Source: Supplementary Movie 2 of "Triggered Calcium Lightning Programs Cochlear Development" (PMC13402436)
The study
The authors image calcium in cochleae freshly isolated from rat and mouse pups, before the ear canal opens, and ask how calcium activity arises there before hearing starts. Much of the work concerns the inner supporting cells of Kölliker's organ, a transient structure next to the inner hair cells.

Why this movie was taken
It belongs to the basic description of calcium activity in untreated tissue, with no drug or laser stimulus described for it. The tissue is from a rat pup, postnatal day 4 to 7 (exact age not given), loaded with the calcium dye Cal-520 (green, brighter when calcium rises). It is a single-panel time-lapse confocal view of one image plane; no cell types are labelled in the frames. The printed clock runs from about 2 s to 5 min 57 s over 299 frames, about 1.2 s apart. Scale bar 50 µm.

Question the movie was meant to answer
Without any stimulus, does calcium change in this tissue, and if so where, when, how often and over what area?

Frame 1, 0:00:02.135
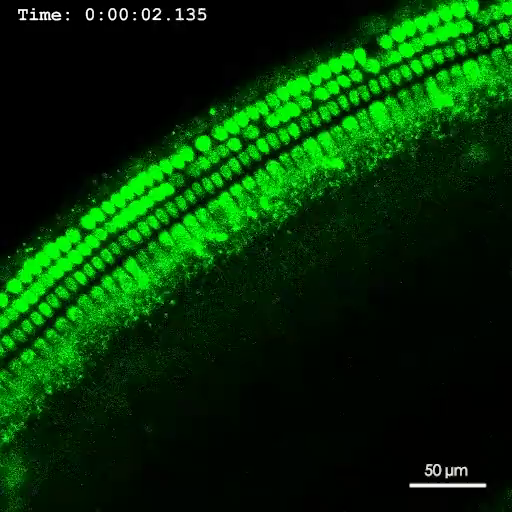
This is a pre-hearing organ of Corti, where hair cells sit among supporting cells before airborne sound can drive them. No cell type is labelled, so I identify them by layout: three rows of rounded outer hair cells follow the outer edge, a dark strip probably occupied by pillar cells comes next, and then a single row of inner hair cells. Medial to these, a grainy band should be the inner supporting cells at the lateral edge of Kölliker's organ. The nearly dark region beyond is probably more of that organ, with little dye, low calcium or tissue outside the focal plane.

In other work, inner supporting cells release ATP spontaneously. P2RY1 receptors then release calcium from internal stores, calcium-activated TMEM16A channels let chloride out, potassium follows, and nearby inner hair cells depolarise (PMC7015667). Further ATP release, and probably IP3 passing through gap junctions, spreads the signal (PMC6077211). This recording asks whether calcium changes without any stimulus.

At the start, the hair cell rows are orderly and mostly continuous, so the epithelium looks well preserved. Cal-520 is brightest in the two outermost hair cell rows and patchy along the inner hair cell row, where several elongated cells stand out; uneven dye loading could explain this as well as raised calcium. Two small patches, one at the field edge and one far along the organ about 50 µm medial to the inner hair cells, stand out faintly from the dark region. They may be events already in progress, but a single frame cannot show that.

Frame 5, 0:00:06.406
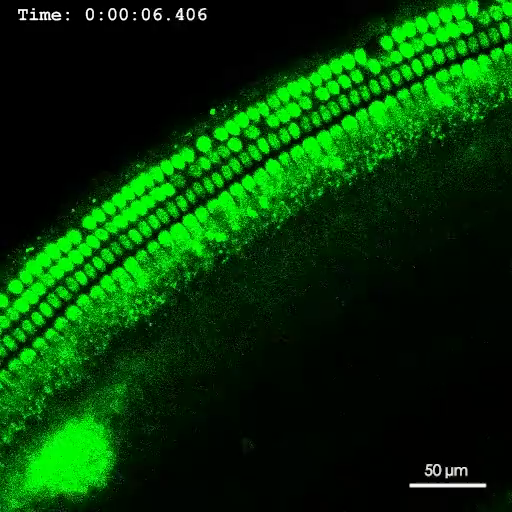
Supporting cells of Kölliker's organ have started a spontaneous calcium event about 70 µm medial to the inner hair cells. Cal-520 rises in a spot about one or two cells wide at 3.2 s, which becomes a saturated patch about 55 µm across by 6.4 s. The active area spreads fastest in the first second, its edge moving roughly 16 µm/s, then slows to about 5 µm/s. This is too large for one cell, so neighbours are being recruited, probably by ATP acting on purinergic receptors, with gap junctions possibly helping. Slowing would fit a signal diluting from a point source. The small patch at the field edge, already raised in the first frame, brightens and is absorbed.

A weaker extension runs along the organ, parallel to the hair cells, while the grainy band beside them has not joined. The earlier "dark region" therefore contains dye-loaded cells, probably at low resting calcium. A faint distant patch fades, perhaps an earlier event ending. Inner hair cells look sharper along the whole row, more likely a focus change than activation.

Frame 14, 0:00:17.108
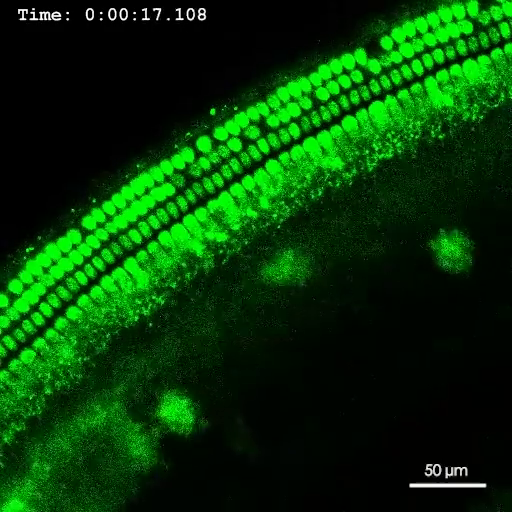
Kölliker's organ now fires from several separate places, so the spontaneous activity is patchy rather than one tissue-wide wave. In the first event, Cal-520 stays near saturation until about 8 s, then drops while the edge creeps outward at roughly 1 µm/s or less. By 17.1 s the active area is a dim disc with a brighter rim, as expected if cells recruited first recover first. SERCA and plasma membrane pumps are probably clearing calcium.

A second group of cells, about 55 µm medial to the inner hair cells, starts at 8.5 s and fades while confined to about 30 µm. A small, dim group some 135 µm medial is active from about 7.5 to 16 s, so even the nearly black tissue holds dye-loaded, responsive cells. Two more groups, about 90 and 105 µm medial, start at 16.0 and 15.0 s; the first lies just beyond the first wave, across a dim gap. That suggests a new initiation site, though diffusing ATP could have triggered it.

A faint band along the organ brightens around 8.5 to 10.7 s, then fades; whether it linked the first two events is unclear. The hair cells show no clear response, but many are too saturated to reveal a rise.

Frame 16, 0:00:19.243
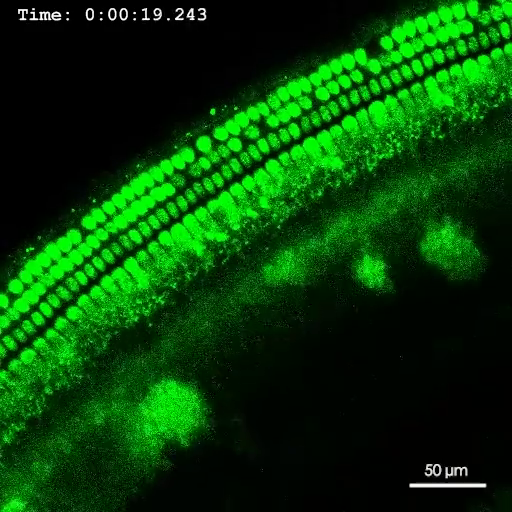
Kölliker's organ is recruiting cells at several sites at once, while a faint calcium rise probably also runs along much of its length. Cal-520 spreads outward from the two newest sites, from about 27 to 42 µm across, with edges moving roughly 3 to 4 µm/s, in the range of the first wave's later spread. A third medial group appears at 18.2 s and is about 24 µm across a second later. Dark tissue still separates it from the nearest active group, so it probably has its own start site. The first wave keeps recovering, its rim fading where the neighbouring new wave now meets it.

The band about 50 µm medial to the inner hair cells brightens again, over nearly 300 µm in two seconds. That is too fast for one wave travelling at these speeds; many weak local rises or a faster shared signal could explain it. Tissue movement into focus is also possible, although the hair cells stay equally sharp and show no clear response.

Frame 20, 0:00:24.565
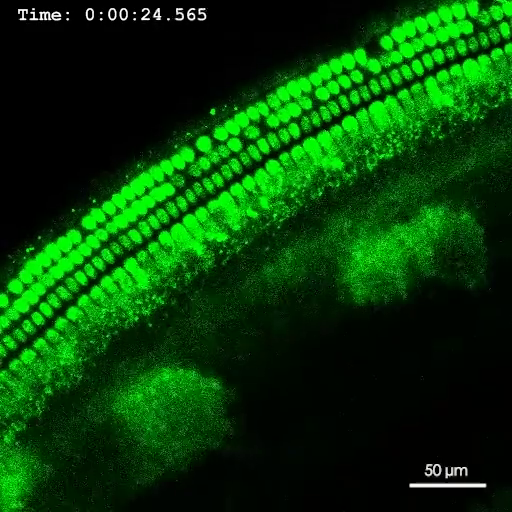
Two neighbouring events in Kölliker's organ have grown into each other, so separately started signals now form one active area about 95 µm long. The later group widens from about 24 to 46 µm, its edge moving near 2 µm/s, while the older one dims from its centre and keeps a weak far rim. Cal-520 rises in the cells between them by 24.6 s. The junction does not flare, and the recovering cells have not fired again, as expected if emptied stores or desensitised receptors leave them briefly refractory.

The event farther along the organ spreads to about 78 µm at roughly 3 µm/s, also dimming. Another group activates at the field edge, so its origin may lie outside view. Both larger areas stop sharply medially, perhaps where responsive or dye-loaded cells end, or leave focus.

The long faint band fades while the hair cells stay sharp, favouring a brief calcium rise over a focus shift. The hair cells still show no clear response.

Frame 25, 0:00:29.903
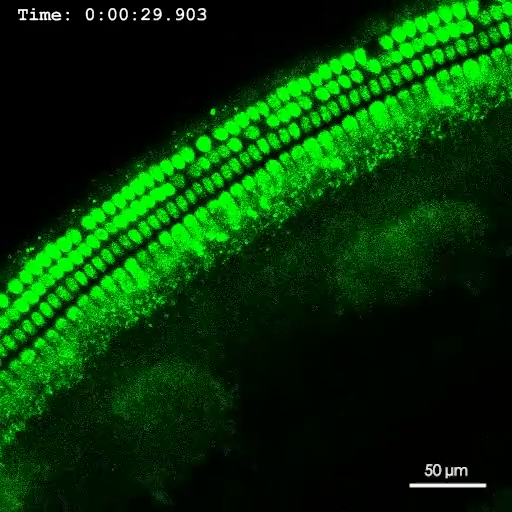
Kölliker's organ is now recovering: every active group loses calcium, and no new start site appears for about 5 s. Cal-520 falls smoothly in the merged area and in the event farther along the organ, leaving both as faint patches by 29.9 s, while the group at the field edge also dims. The later events therefore last roughly 12 to 14 s from first rise to near rest.

Spread has almost stopped. The edges advance only a few micrometres, about 1 µm/s or less, with faint specks at the medial margin of the farther event. Extracellular ATP has probably been diluted and broken down by ectonucleotidases until it no longer recruits neighbours, while pumps clear calcium from cells already activated. The lateral rims stay slightly brighter than the centres, again fitting later recruitment there.

The long faint band has almost gone, and the hair cells remain sharp and unchanged, so focus loss is an unlikely cause of the dimming. The activity so far looks episodic, with a shared quiet phase that may be chance.

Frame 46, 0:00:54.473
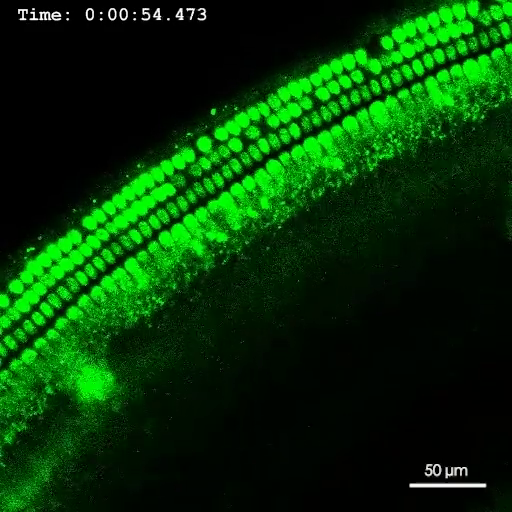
Kölliker's organ resumes firing after the lull, now closer to the hair cells, and one site fires twice. At 31.0 s, one frame after the lull's last view, Cal-520 rises abruptly about 35 µm medial to the inner hair cells, peaks by about 33 s and spreads into the adjoining grainy band, which joins an event for the first time.

As this fades, a second group about 40 µm along the organ starts at 37.4 s, spreads from about 18 to 40 µm between 38.5 and 41.6 s, and is nearly gone by 51.3 s. ATP from its neighbour could have triggered it, but a gap separates them at first, so independent firing is possible.

At 53.4 s the first site starts again, within a few micrometres of its earlier position, and is strongly active by 54.5 s. Roughly 22 s from start to start was therefore enough for recovery, probably through store refilling and receptor resensitisation. A strip about 70 µm long also brightens, beginning at the field edge at about 52.3 s, about a second before the refiring. It lies too far from the refiring site to have reached it at the usual wave speed, so the two starts are probably separate. The hair cells show no clear response.

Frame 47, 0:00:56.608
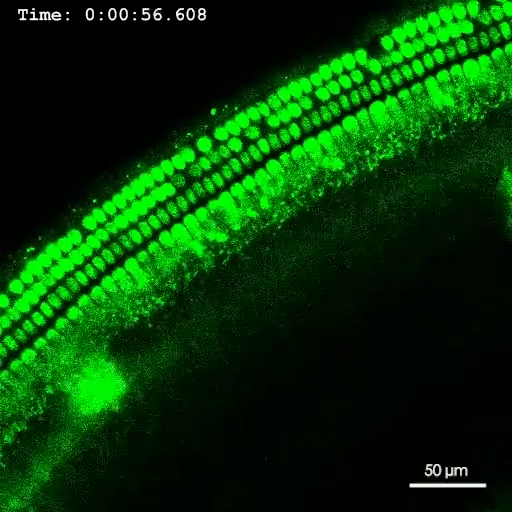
Kölliker's organ is now recruiting neighbours around the site that fired again, so its second event is a spreading one and not just a repeat in the same few cells. Strong Cal-520 signal widens from about 25 to 37 µm, with the edge moving roughly 2 to 4 µm/s, in the range of earlier waves and somewhat faster away from the hair cells. The centre stays saturated, so calcium there has not visibly begun to recover. Cells that had time to refill their stores can probably respond to ATP again, although gap-junction spread would look similar.

The grainy band between this site and the inner hair cells stays raised and may brighten slightly, while the strip toward the field edge holds or dims a little. Far along the organ, another group of supporting cells activates over about 45 µm at the opposite field edge. Its distance makes independent firing likely, though its origin may lie outside view. The hair cells still show no clear response.

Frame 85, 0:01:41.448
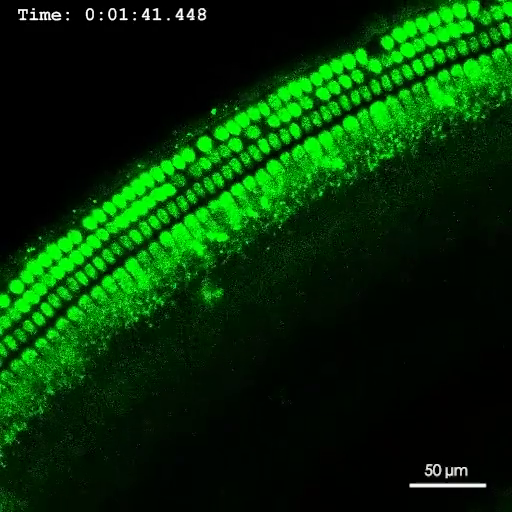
Kölliker's organ clears its calcium and enters a quieter phase, with few, small, well-separated events in place of large waves. At the site that fired twice, Cal-520 is below saturation by about 58 s and near rest by 71.5 s, so pumps clear even a strong repeat response within about 15 s of its peak. The adjoining grainy band, the strip toward the field edge and a faint rise along the organ all fade with it, while the hair cells stay sharp, so focus loss is unlikely.

A group about 50 µm medial to the inner hair cells starts at 68.3 s, covers roughly 25 µm by 71.5 s and is nearly gone by 79 s. No other clear start follows for 18 s, until a small group some 105 µm medial at the field edge is active from about 86.5 to 96 s. At 100.4 s a few cells about 75 µm farther along the organ switch on and cover some 13 µm by 101.4 s, so this event is just beginning. The tissue between stays dim, suggesting separate initiation, perhaps with too little ATP release to recruit many neighbours. The hair cells still show no clear response.

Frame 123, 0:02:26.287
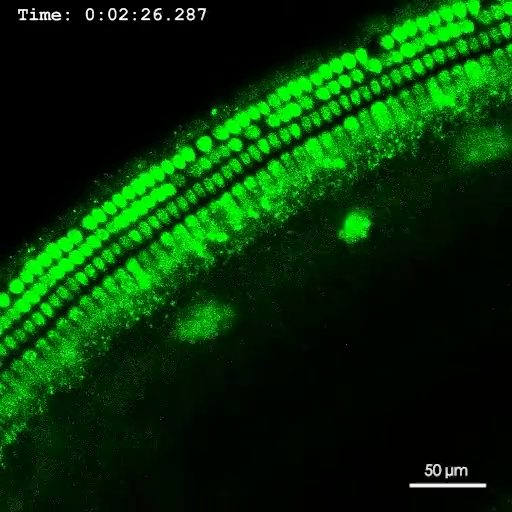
Kölliker's organ returns to frequent, independent firing after the lull. The few cells that switched on at 100.4 s reach only about 20 µm, peak within about 3 s and are almost at rest by 107.8 s, so they recruited few neighbours.

New groups of supporting cells then appear at scattered sites, five of them between 106.8 and 114.2 s and most starting below 20 µm across. One widens from about 17 to 35 µm between 123.9 and 128.1 s, then dims without further spread. Near the field edge, a bright patch that began at 114.2 s fades by 123.9 s; a second event starts beside it at about 124.9 s, becomes a disc about 75 µm across by 129 to 131 s and is gone by about 140 s. The size range probably reflects how much ATP each site releases and how many neighbours have recovered.

At 146.3 s, Cal-520 shows different stages together: a compact bright group, one spread to about 39 µm, and one fading beside the grainy band. This argues against a tissue-wide pacemaker. The inner hair cells do not brighten; their whole row dims slightly, as a slow focus drift would produce.

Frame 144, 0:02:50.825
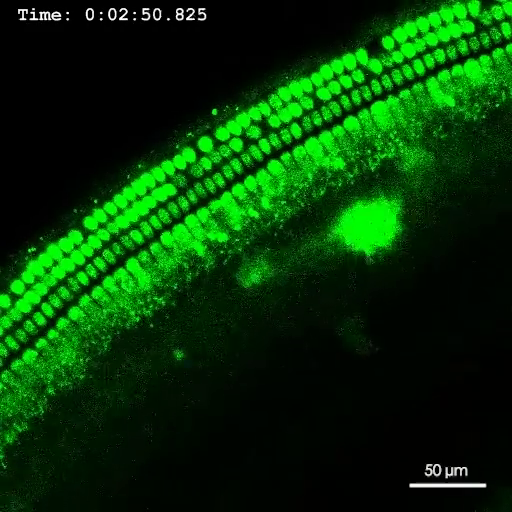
Kölliker's organ keeps firing in local events until one site produces a large wave. The compact group seen at 146.3 s fades without spreading and is nearly gone by 154.8 s. Cells within about 10 µm of it are quiet at 168.7 s, light up over about 28 µm by 169.8 s and fill a saturated patch about 46 µm across by 170.8 s, the edge moving roughly 8 µm/s. Nearly the same site thus gives a small and then a large response, probably because more ATP was released or more neighbours had recovered.

Before that, a group at the edge of the grainy band fires at 155.9 s, widens to nearly 40 µm by 158 s and spreads into the band. Its first cells darken while activity moves on along the organ, so fresh cells are recruited as earlier ones recover.

Elsewhere, a group about 120 µm medial to the inner hair cells turns from a compact patch into a dim crescent, probably early-recruited cells recovering first, and a spot about 7 µm across, perhaps a single cell, recruits no visible neighbours. Cal-520 rises only slightly within the inner hair cell row next to the active band, so a hair cell response is still unproven.

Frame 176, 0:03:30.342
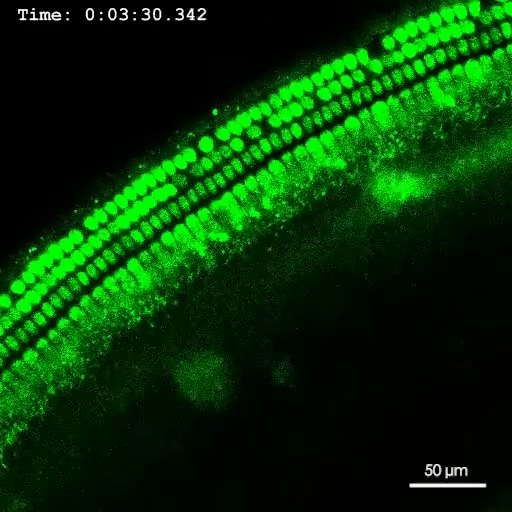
The large wave in Kölliker's organ runs its course, then smaller groups of supporting cells fire in turn. Its active area widens from about 46 to 58 µm in the first second, the edge moving near 6 µm/s, reaches about 64 µm by 174 s and then stops, although Cal-520 stays near saturation until about 176 s. It is near rest by 185.8 s. Spread therefore ends before calcium is cleared, as expected if ATP dilutes and is degraded while already activated cells are still emptying their calcium.

Almost the whole organ is then quiet. By 191.1 s two separate medial groups are active, and both fade by 203.9 s. Another pair starts at about 202.9 s; one widens to about 35 µm as it dims, the other recruits few neighbours.

At 208.2 s a group about 40 to 50 µm medial to the inner hair cells starts, and about half of its later area lies within the former wave, so cells there have recovered within about 38 s of that wave's start. A fainter strip between it and the field edge brightens in the same frame, so the strip may come from a second source outside view or be coupled through gap junctions. The hair cells still show no clear response.

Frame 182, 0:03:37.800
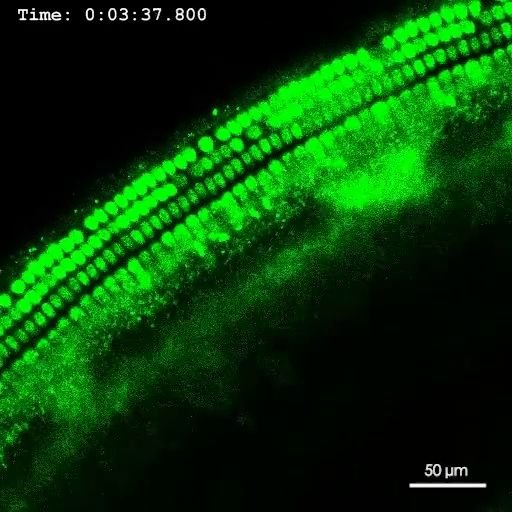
A new event starts on the outer side of the organ of Corti and runs medially into the group already active in Kölliker's organ. At 212.5 s Cal-520 rises over about 16 µm among the innermost outer hair cells and at the edge of the pillar strip, while the inner hair cell row and grainy band beside it are unchanged. These join at 213.5 s, and the lateral edge of Kölliker's organ at 214.6 to 215.7 s. By 215.7 s the signal covers about 70 µm of the outer rows, each end moving roughly 8 µm/s. The medial cells then saturate over about 70 µm by 217.8 s.

The rise fills the gaps between outer hair cells and leaves the cell bodies as dark islands, so Deiters' and probably pillar cells carry it. Neighbouring rows do not change, which argues against a focus shift. In other work, waves pass from Kölliker's organ to Deiters' cells after about 1.7 s and Deiters' cells are thought not to start them (PMC6484507); the order here is the reverse, although a link from the older medial group below the focal plane remains possible.

A second site, in the grainy band about 240 µm along the organ, starts one frame after the outer one and spreads medially. The long faint band between them rises only after both, so it did not visibly link them.

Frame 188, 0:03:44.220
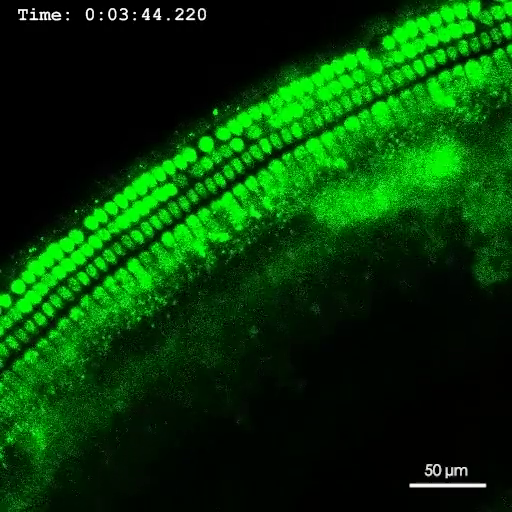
The wave now recovers at different rates in different tissues while its medial part keeps moving along Kölliker's organ. The grainy band clears first and is back near rest by 224.2 s. Between the outer hair cells, Cal-520 has fallen only to about 70% of its peak rise, roughly 12 s after it began. The presumed Deiters' cells therefore clear calcium more slowly than the inner supporting cells, or keep receiving stimulus for longer. The outer hair cell bodies look distinct again as the gaps dim and show no clear response of their own.

The medial group lengthens from about 75 to 100 µm. Its front advances near 4 µm/s parallel to the hair cells, about half the speed of the outer spread, while cells behind it dim. ATP or gap junctions probably recruit fresh cells ahead as pumps clear calcium behind.

From about 219 s, a faint active area enters from the field edge ahead of this front and spreads medially at roughly 4 µm/s. Its origin may lie outside view. The distant second site fades while activity shifts toward the opposite field edge, and the long faint band dims too.

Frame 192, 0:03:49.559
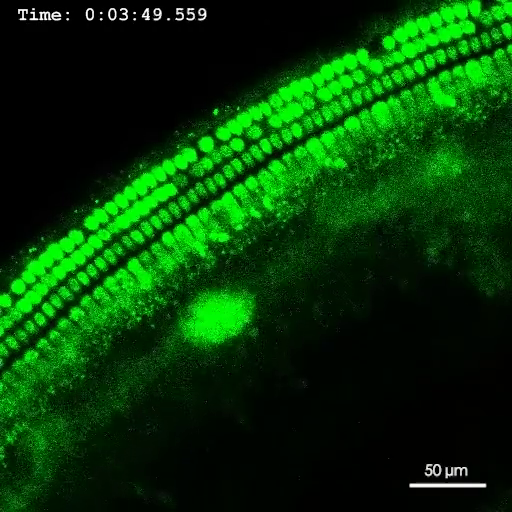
Kölliker's organ starts a new, strong event while the older wave shuts down. About 55 to 60 µm medial to the inner hair cells, a patch already some 24 µm long appears by 226.4 s in supporting cells that were dim a second earlier. Cal-520 saturates as the patch grows to roughly 42 µm by 228.5 s and 46 µm by 229.6 s. Its edge slows from about 4 to 2 µm/s, again fitting a transmitter such as ATP diluting from a local source. About 75 µm of quiet tissue separates it from the older wave's stalled near end, so a wave at the observed speeds did not carry it there; a separate start is more likely.

The older wave dims along its whole length, with its last-recruited end near the field edge staying brightest. The faint area beyond it breaks into weak patches, and the distant site fades to an arc. The hair cells show no clear response.

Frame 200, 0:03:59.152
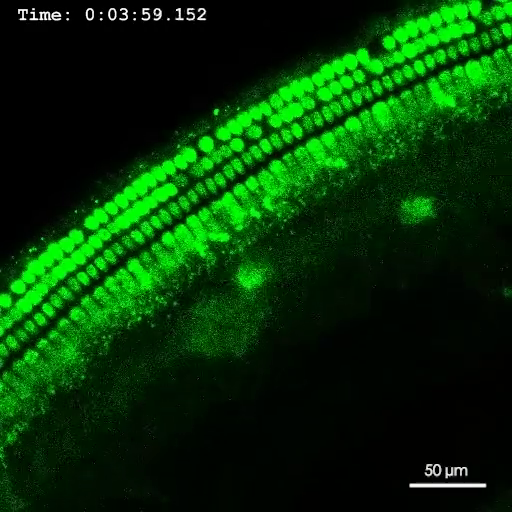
Kölliker's organ clears its strong event and then starts two small ones as the rest of the tissue falls quiet. The event's area widens from about 46 to 55 µm by 234.9 s, its edge slowing to roughly 1 µm/s. Cal-520 falls below saturation by 232.8 s, exposing a mosaic of brighter and dimmer spots about one cell across, so neighbours probably differ in peak calcium or clearance. By 239.2 s only a faint disc remains, about 13 s after onset, in line with earlier events. The older wave, its distant partner and the long faint band also fade.

A group about 19 µm across activates by 237.0 s near the medial margin of the older wave and barely spreads. By 239.2 s another, about 18 µm across, appears just lateral to the fading disc. Its compact, bright form after the wave had stalled favours a new start site, though residual ATP could have triggered it. The hair cells show no clear response.

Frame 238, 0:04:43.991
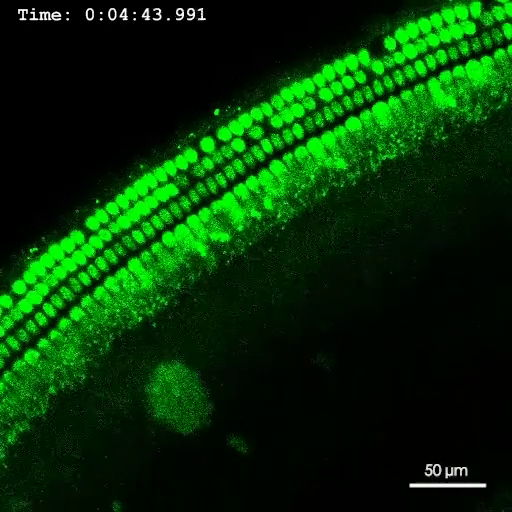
Kölliker's organ alternates a local wave, a quiet spell and another wave. The small group lateral to the fading disc does recruit neighbours: its Cal-520 area widens from about 18 to 45 µm by 245.6 s, its edge averaging about 2 µm/s. It expands mostly along the organ and hardly re-enters the recovering disc, as expected if those cells are still refractory. By 254.1 s it is nearly at rest, while a weak group that began at about 250 s touches the grainy band.

No clear new start follows until 260.5 s, when a compact bright group appears near the field edge, followed a second later by a dim one about 110 µm medial. At 265.9 s a group starts inside the former disc and reaches about 17 µm, so some cells there have recovered within about 40 s. At 275.5 s a fresh group starts roughly 85 µm medial to the inner hair cells, is saturated and about 34 µm across a second later, and reaches about 46 µm by 284.0 s as calcium falls, spreading below 1 µm/s. Small separate spots are active nearby.

Inner hair cells brighten by nearly a third along the whole row within about 4 s from 260.5 s while the outer margin dims. A sudden focus shift explains this better than activation.

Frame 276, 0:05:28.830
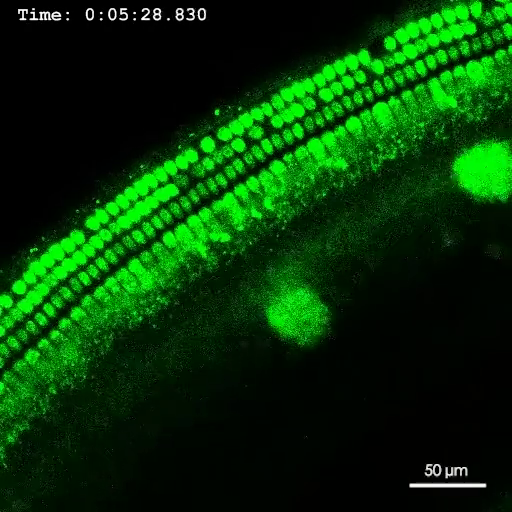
Kölliker's organ sinks into near silence again, then supporting cells fire strongly at two distant sites almost together. The previous wave is almost at rest by 290.4 s. A group about 20 µm across is active at 298.9 s and widens only to about 25 µm as Cal-520 dims. After a single small spot that began near 311 s, almost nothing remains at 321.4 s, while the hair cells stay sharp, so focus loss is an unlikely cause.

At 324.6 s a group starts about 85 µm medial to the inner hair cells, and one second later another starts at the field edge, some 160 µm away and about 65 µm medial. Each reaches about 40 to 45 µm by 328.8 s, their edges moving roughly 3 to 7 µm/s at first; the field-edge group stays saturated while the other begins to dim. Neither could have reached the other at these speeds. The long faint band between them rises only from about 327.8 s, after both had begun, so it did not visibly carry a signal from one to the other. Coincident ATP release is the simplest reading, although a fast signal that this dye does not show is possible. The hair cells show no clear response.

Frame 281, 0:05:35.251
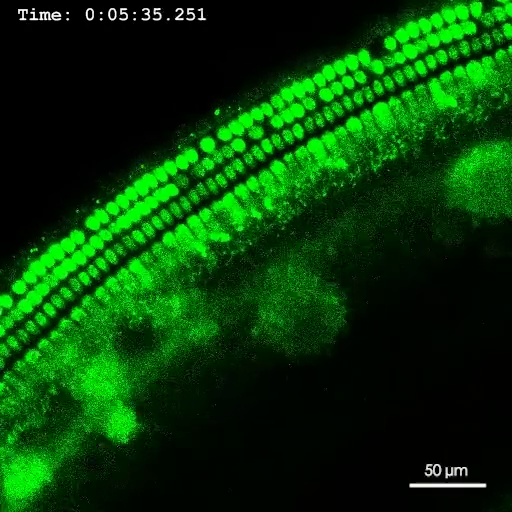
The two paired events in Kölliker's organ are followed by a much wider calcium rise, which reaches the grainy band beside the inner hair cells before new strong foci appear. By 329.9 s the band brightens over roughly 60 µm, while a fainter rise extends along the organ, reaching the field edge by about 333 s at very roughly tens of µm/s. That is faster than the usual waves, so gap-junction coupling or near-simultaneous firing seems likelier than slow ATP diffusion alone.

A compact group ignites by 331.0 s where the band was already raised and widens to about 25 µm by 333.1 s. As it dims, two more are active by 335.3 s, one at its medial margin and one at the field edge. An area about 25 µm wide stays dark within the active tissue. Cells there raised calcium strongly near 40 s, so they are dye-loaded and can respond; they are probably unresponsive or out of reach this time.

The original pair widens and dims, the middle one to about 60 µm. Calcium rises between the inner hair cells next to the band, probably in the phalangeal cells around them, but not clearly in the hair cells themselves.

